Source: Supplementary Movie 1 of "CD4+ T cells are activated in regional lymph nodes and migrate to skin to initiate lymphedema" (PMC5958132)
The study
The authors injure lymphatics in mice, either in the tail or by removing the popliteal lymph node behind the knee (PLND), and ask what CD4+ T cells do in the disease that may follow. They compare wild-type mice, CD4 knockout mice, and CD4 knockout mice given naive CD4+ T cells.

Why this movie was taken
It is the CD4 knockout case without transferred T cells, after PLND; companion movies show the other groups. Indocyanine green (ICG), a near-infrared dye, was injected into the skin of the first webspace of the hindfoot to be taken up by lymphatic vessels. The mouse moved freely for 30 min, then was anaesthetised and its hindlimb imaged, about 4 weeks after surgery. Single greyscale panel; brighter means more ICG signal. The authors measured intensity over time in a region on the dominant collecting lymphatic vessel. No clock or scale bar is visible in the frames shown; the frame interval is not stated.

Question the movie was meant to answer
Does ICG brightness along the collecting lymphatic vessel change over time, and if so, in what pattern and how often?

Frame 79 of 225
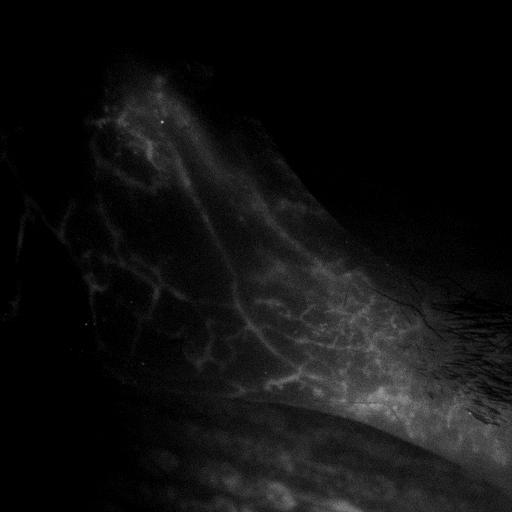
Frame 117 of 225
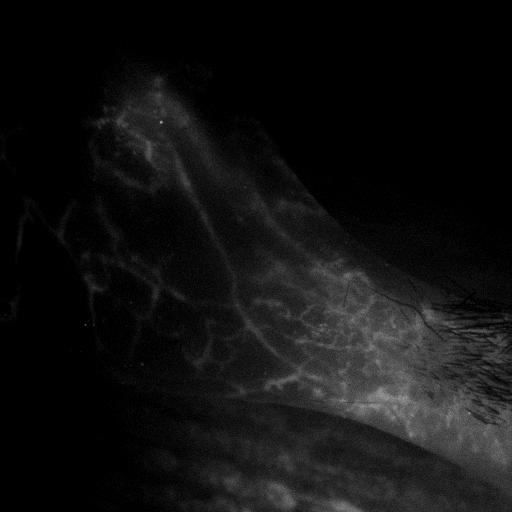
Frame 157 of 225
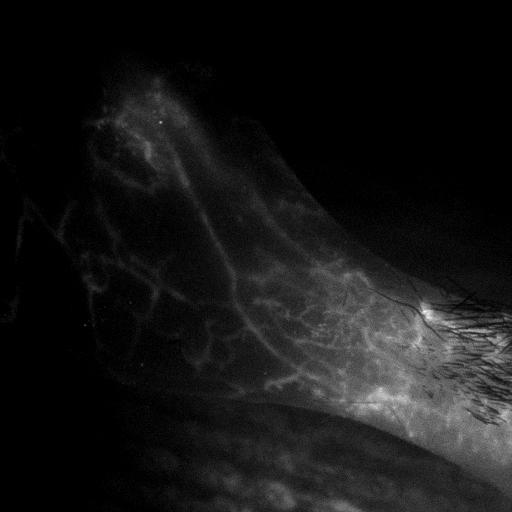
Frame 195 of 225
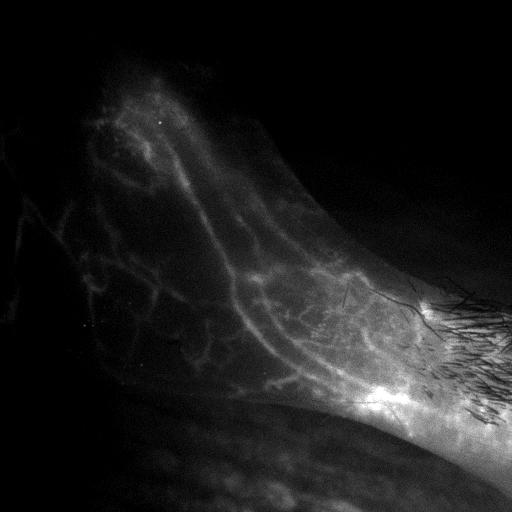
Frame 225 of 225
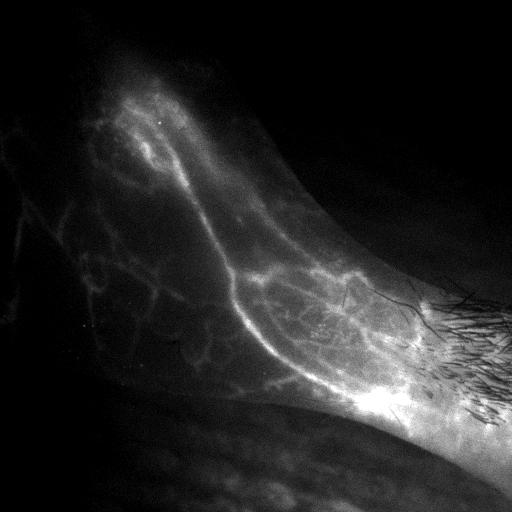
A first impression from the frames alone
The collector beats less often as its dye load rises, moving to large, widely spaced strokes. Seen: beats about every four frames up to about frame 158 lengthen to four to nine, with one gap of about fifteen (frames 203 to 218). Meanwhile the lower stretch becomes much brighter and each stroke still empties a similar fraction. Established: higher filling pressure normally speeds mouse popliteal vessels, whereas imposed forward flow inhibits contraction in isolated rat collectors. Inference: strong inflow, perhaps through shear-induced nitric oxide, may be slowing the pacemaker while stroke size is kept. Deepening anaesthesia is a competing cause, though a neighbouring channel on the same limb does not slow to the same degree.

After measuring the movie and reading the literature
Lymph vessel beats thin out as dye rises
Late in the movie, as more dye reaches the leg, the main lymph vessel beats a little over half as often but empties by the same fraction each time; other vessels in the limb may slow too, and the cause cannot be told from the movie.

The tests that would name the cause cannot be run on this movie: inflow, temperature, anaesthetic depth and NO were not recorded. Two tests that could be run went against the interesting version. Slowing of the main collector is not statistically different from that of 5 of 5 other sites on the limb, and dye level alone does not predict beat rate.

What is seen is solid. Collecting lymphatics push lymph by rhythmic contraction, visible as brief dimming of an ICG-filled vessel. In this one CD4 knockout limb the mid collector empties about every four frames until about frame 158, then every seven; mean interval rises from 3.95 to 6.67 frames. Its beat rate falls to 0.54-0.59 of the earlier value at all four thresholds, less in the lower stretch (0.65-0.83). Filled brightness meanwhile rises three- to fivefold. Each beat still removes about 70% of the mid-stretch signal and 55-63% of the lower. Drift, splices and saturation do not explain this.

Two corrections apply. The longest gap contains a partial upstream dip. And the vessel does not measurably widen, so strokes are larger in dye units only.

The first reader noted that a neighbour slows less. Its lower stretch does keep its pace, but its upper stretch slows, as does the junction between the vessels. A limb-wide cause such as anaesthesia or cooling therefore remains open.

All three other movies contain a vessel that slows as dye rises, but with exceptions. In the iNOS knockout the collector falls to 7 beats per 100 frames, yet rebounded earlier while brightening. WT slows at frames 17-25, with only 3-4 beats before. In AT a second vessel brightens and slows, while the main collector does neither in step. Slowing without iNOS, in one animal, suggests that enzyme is not required; shear and eNOS are untested.

I lean, at about 35%, to inflow inhibiting active beating: dye delivery rises limb-wide and during the long pause the lower stretch fills with little upstream contraction. Time under anaesthesia, dye toxicity and dropped beats together outweigh it.

The paper reports average frequencies only. Fig. 1k does not show this slowing; Fig. 6f plots widening spacing in iNOS KO without comment; Supplementary Fig. 5 is still images. The nearest opened work found a within-recording fall in the dominant rat-tail vessel after dye arrival. What remains new is a mouse example, in the living limb, of unknown cause.

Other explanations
1. Time, anaesthesia or cooling, about 25%. For: imaging under anaesthesia; most comparison sites on the limb slow to some degree; iNOS KO interval tracks time better than fill. Against: AT collector does not slow; WT changes near its start.
2. ICG, or ICG plus light, inhibiting the vessel, about 20%. For: brightness rises without widening, so more dye per volume; ICG inhibits isolated vessels dose-dependently (Gashev 2010, as cited in PMC3744037 and PMC11240381). Against: lower collateral and AT 80-120 load without clear slowing; Aldrich 2012 found no concentration effect in mice (cited in PMC11240381); longitudinal ICG did not affect control mice (PMC4149501).
3. Dropped or non-conducted beats, about 12%. For: intervals go from about 4 to 7-8; all 10 late collector beats fall within 1 frame of a lower-collateral beat and 8 collateral beats have no collector dip. Against: not beyond chance (null 0.77, p=0.08; same-frame p=0.52).
4. Poor emptying or slow beating causing the brightness, about 6%. Against: emptied fraction unchanged; dye rises limb-wide.
5. Detection error, about 2%. Mid-stretch result holds at 4 of 4 thresholds.

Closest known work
Nearest: PMC3744037 (opened), Weiler and Dixon 2013, rat tail NIR imaging. Packet frequency peaks at or just after dye arrival, then falls to steady state in the dominant but not the non-dominant vessel; NO donor lowers it; ICG retention depresses function later. Same: within-recording fall in a dominant collector. Differs: here a late dye surge accompanies the fall. 
PMC12148206 (opened in part), Davis and Bertram 2025: imposed flow lowers frequency and amplitude and limits conduction in rat mesenteric vessels; authors report being unable to demonstrate flow inhibition in isolated mouse vessels. Differs: ex vivo, flow controlled.
PMC4149501 (opened): mouse popliteal node removal; frequency falls at days 2-6, recovers by day 13. Across days, not within a recording.
PMC11240381 (opened): conflicting evidence on ICG toxicity.
PMC6456495 (abstract in search only): shear inhibits rat thoracic duct.
Gashev 2002, 2010 and Aldrich 2012 only as cited there.
Left as new: an in vivo mouse example of slowing during a dye surge with emptied fraction kept, including one iNOS KO animal. No cause is new.

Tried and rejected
Vessel-specific slowing: I held this in the first draft; direct contrasts with 5 sites on the same limb are non-significant, so it is withdrawn. AT as a clean negative control: withdrawn, since 1 of its 2 vessels slows as it brightens. Fill as sufficient cause: matched brightness does not support it. Distension: not seen in width. Two-to-one dropped beats: not beyond chance. Time calibration from Fig. 1k: traces could not be matched by eye. Raw-box collateral trace missed early beats and was replaced by a background-subtracted path. Second vessels in WT and iNOS KO (WT left, iNOS ring and lateral) show too few dips to test. Cannot be run here: faster sampling, logged temperature and anaesthesia, controlled inflow, NOS inhibition, ICG-free tracer.

